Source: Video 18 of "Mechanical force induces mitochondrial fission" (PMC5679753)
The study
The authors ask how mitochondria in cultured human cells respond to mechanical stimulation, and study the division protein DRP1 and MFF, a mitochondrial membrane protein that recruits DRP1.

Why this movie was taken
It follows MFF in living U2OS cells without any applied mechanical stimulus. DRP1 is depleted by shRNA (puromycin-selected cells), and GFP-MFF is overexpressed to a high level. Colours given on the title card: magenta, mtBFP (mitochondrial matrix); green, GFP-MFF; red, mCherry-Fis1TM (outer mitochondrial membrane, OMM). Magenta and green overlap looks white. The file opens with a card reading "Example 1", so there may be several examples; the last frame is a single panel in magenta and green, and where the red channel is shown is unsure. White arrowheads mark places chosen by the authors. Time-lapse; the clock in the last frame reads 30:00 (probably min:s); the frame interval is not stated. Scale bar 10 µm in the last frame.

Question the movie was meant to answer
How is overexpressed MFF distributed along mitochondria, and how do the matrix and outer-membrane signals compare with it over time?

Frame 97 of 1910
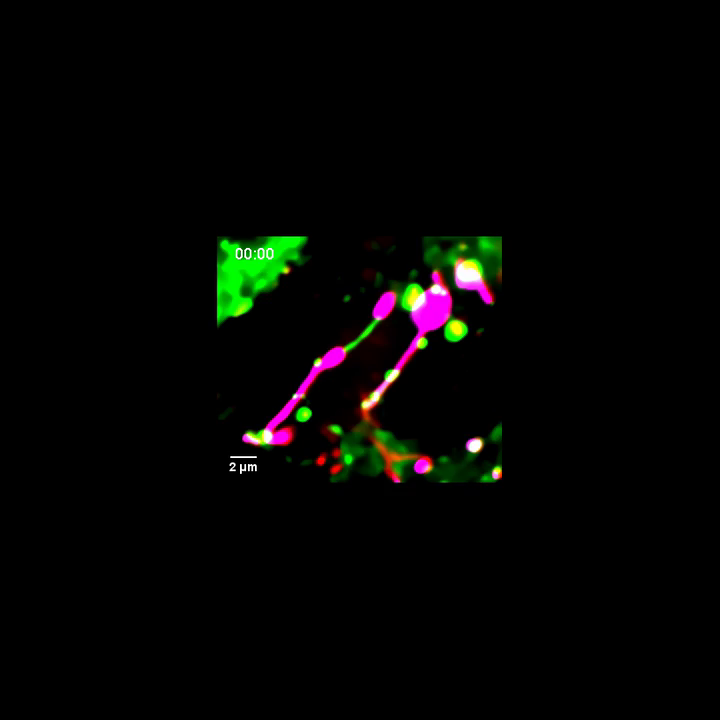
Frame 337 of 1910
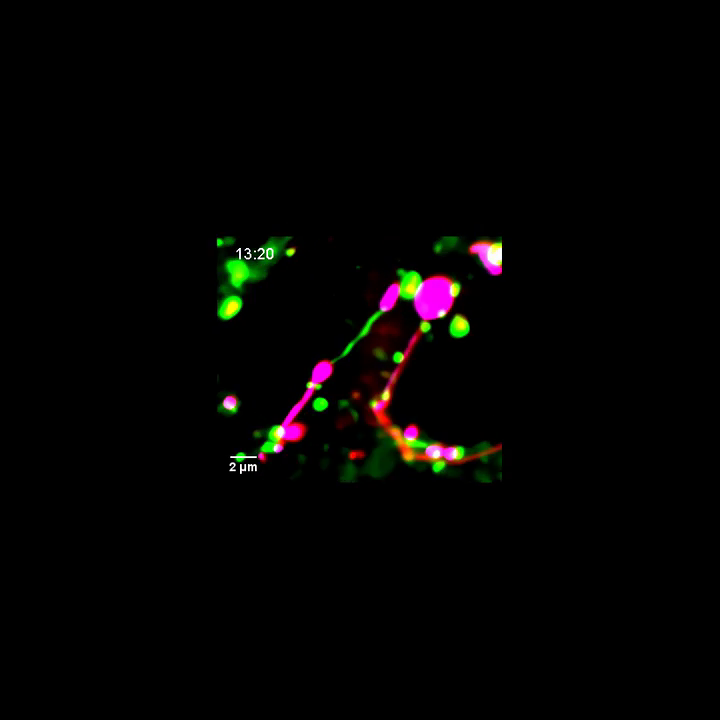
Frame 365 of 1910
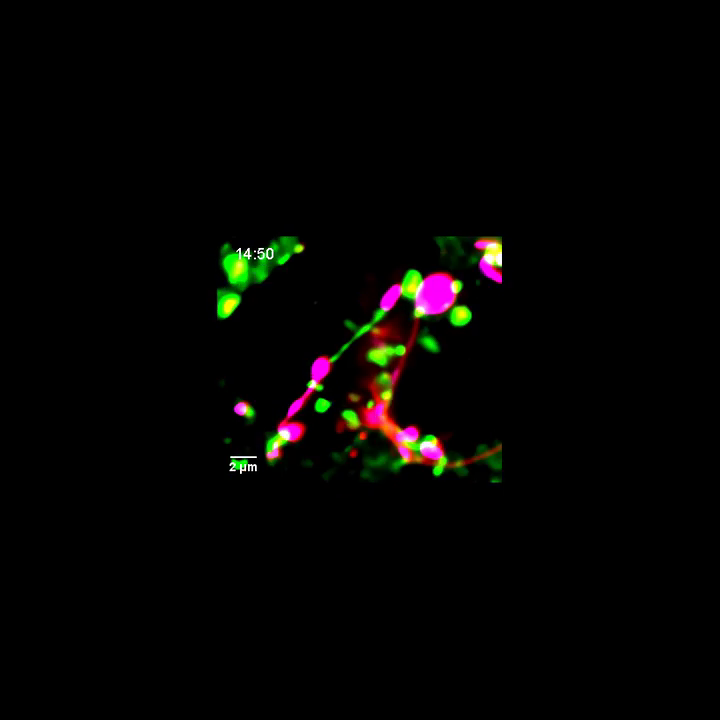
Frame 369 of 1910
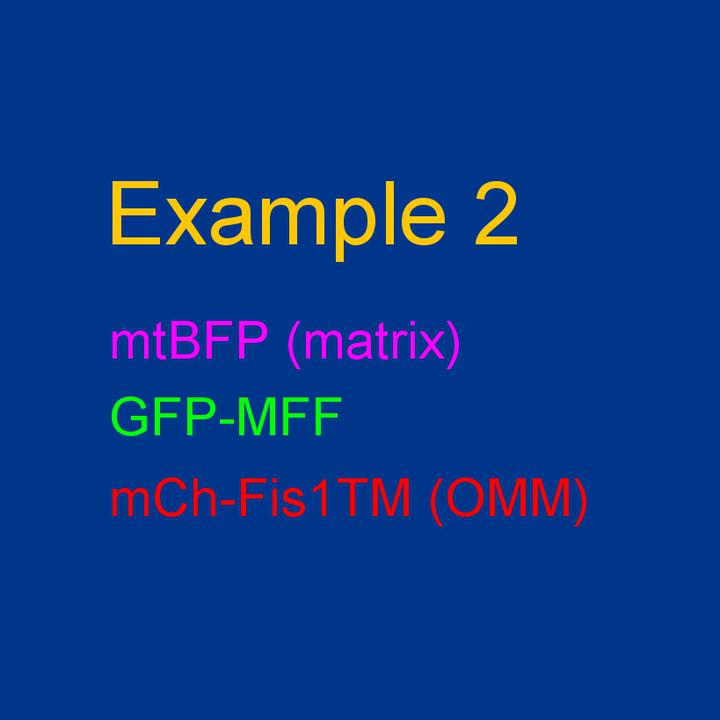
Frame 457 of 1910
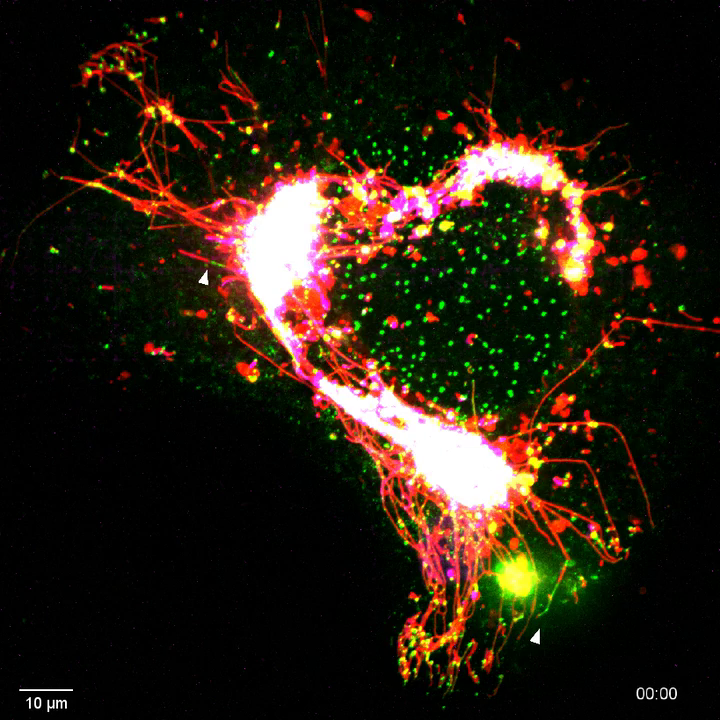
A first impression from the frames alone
Two outer-membrane proteins segregate: MFF-rich segments are Fis1TM-poor, and other equally thin, matrix-poor tubules are the reverse. Seen: the Example 1 bridge carries strong GFP-MFF with hardly any mCherry-Fis1TM or mtBFP. A few micrometres away the neighbour's shaft loses its matrix but keeps Fis1TM, with MFF only in spots. In Example 2, MFF segments lie between Fis1TM-rich flanks on one line. Inference: thinness or matrix loss alone does not sort MFF. Matrix-poor tubules seem to have two outer-membrane states, as expected if crowded or oligomerised MFF forms a domain that excludes other anchors. A fixed curvature preference would not predict thin tubules without MFF unless their diameters differ below the resolution limit.

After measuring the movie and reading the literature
Fission receptor and membrane marker sometimes occupy separate stretches
In two cells or fields lacking the division protein DRP1 and overloaded with its receptor MFF, a handful of thin mitochondrial stretches are rich in MFF and poor in a second outer-membrane marker, while most MFF elsewhere overlaps that marker.

The question is whether overexpressed GFP-MFF and a plain anchor, mCherry-Fis1TM, sort apart along one mitochondrial outer membrane when DRP1 is depleted.

First, what speaks against it. The decisive controls (a lipid dye or second outer-membrane marker, tubule diameter, a peroxisome marker) cannot be had from this movie. A test that could be run was negative: in Example 2, elongated MFF objects show a two-sided Fis1TM dip in 4 of 147 object-frames, against 10 of 642 for MFF-low pieces, and one-sided dips are equally common at 13%. The test is insensitive, finding at most one of five visible stretches per frame. Across the network the two proteins are weakly positively correlated, about half of MFF-high pixels are Fis1TM-high, and a shifted-channel control confirms that MFF lies on Fis1TM-positive membrane more than by chance. Segregation is therefore not a cell-wide rule.

What is seen is narrower: six stretches, one in Example 1 and five on four tubules in Example 2, chosen by eye and several marked by the authors. The Example 1 bridge is bright in MFF and almost empty of Fis1TM and matrix for 15 minutes while it lengthens. Late in the movie one neighbour shaft, with little matrix along much of its length, carries about 4 to 6 times more Fis1TM than the bridge and almost no MFF between spots. On the four Example 2 tubules Fis1TM is about 2 to 5 times lower in MFF stretches than in red stretches of the same line; correlation is negative in 11 of 11 tubule-frames but weak in four.

That matrix loss alone need not bring a continuous MFF coat is supported by one shaft; one tail in Video 7 shows that Fis1TM persists without matrix when no GFP-MFF is present. Exclusion by crowded MFF is untested. A narrower tube has less membrane and could give the same deficit; MFF stretches look slightly narrower, within blur. Fis1TM-dim tubules without MFF argue the other way, weakly. Elongated peroxisomes fit isolated green objects better than a thread joining two mitochondria.

Figure 5H already plots near-zero outer-membrane signal through the bridge, though the legend says the signal is continuous. Figure 5-figure supplement 1 has no outer-membrane marker. The nearest paper opened shows Mff gathering on elongated peroxisomes where Pex14p is absent. What is left is a small mitochondrial instance of a known kind.

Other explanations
1. Curvature/area only, no exclusion: ~60%, as above. For: MFF stretches look slightly narrower, negative dip test. Against: dim MFF-free tubules exist.
2. Elongated peroxisomes: MFF sits on tubular peroxisomes when DLP1 fails. ~10% for the six stretches, more likely for isolated green objects. Against: the bridge joins two mitochondrial swellings for 15 min while lengthening, and green lies in line between red. No marker; 'peroxisom' has no hit in the paper.
3. Display clipping or codec hiding faint red: affects fold, not sign; the neighbour is a same-frame positive control. ~5% as sole cause.
4. Channel delay or misregistration: rejected; stretches are microns long, last minutes, and 1 px shifts change little.
5. Different tubules overlapping in projection: possible for single Example 2 stretches, unlikely for the Example 1 bridge.
6. Unequal expression age of MFF and Fis1TM: untested.
7. Chance selection of dips in a patchy Fis1TM network: MFF-low pieces show dips as often, so single Example 2 stretches carry little weight; unlikely for the bridge.

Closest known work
Nearest, opened: PMC3798195: in DLP1-mutant CHO and PEX11b-null cells endogenous Mff gathers at constricted regions of elongated peroxisomes devoid of Pex14p. Same: MFF-rich stretches poor in another membrane protein, in one case with DLP1 impaired. Differs: peroxisome, endogenous, fixed. Left as new: six mitochondrial stretches with overexpressed MFF poor in a plain tail anchor, stable for minutes, plus one reverse shaft.
PMC5679753 (source, opened): plots the bridge; reads it as continuous OMM.
PMC10998583 (opened): matrix-free, Omp25-anchor-positive tubules in ~19% of spontaneous tubulations. Same as the neighbour shaft; passages read show no MFF/anchor segregation.
PMC7658986 (opened in part): Mff promotes MAVS clusters on the outer membrane; not exclusion.
Abstract only: PMC13278180, OMM cargo sorted into mitochondrial-derived compartments; PMC11920102, diacylglycerol-driven tubulation.

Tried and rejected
Objective dip test: no excess in MFF objects over MFF-low pieces (4 of 147 against 10 of 642 two-sided; 13% against 13% one-sided); low sensitivity. Whole-network exclusion: positive association instead. Misregistration: rejected. Apparent width: blur-limited, slightly narrower for MFF stretches. Late rise of Fis1TM-poor elongated MFF objects (0-16% to 28-36%): not claimed, n=12-21 per frame, bleaching not excluded. Automatic tracking of the fifth stretch jumped between segments. The Video 7 frame 961 tail value crossed a drawn white line and was discarded. Example 3 has no outer-membrane channel.

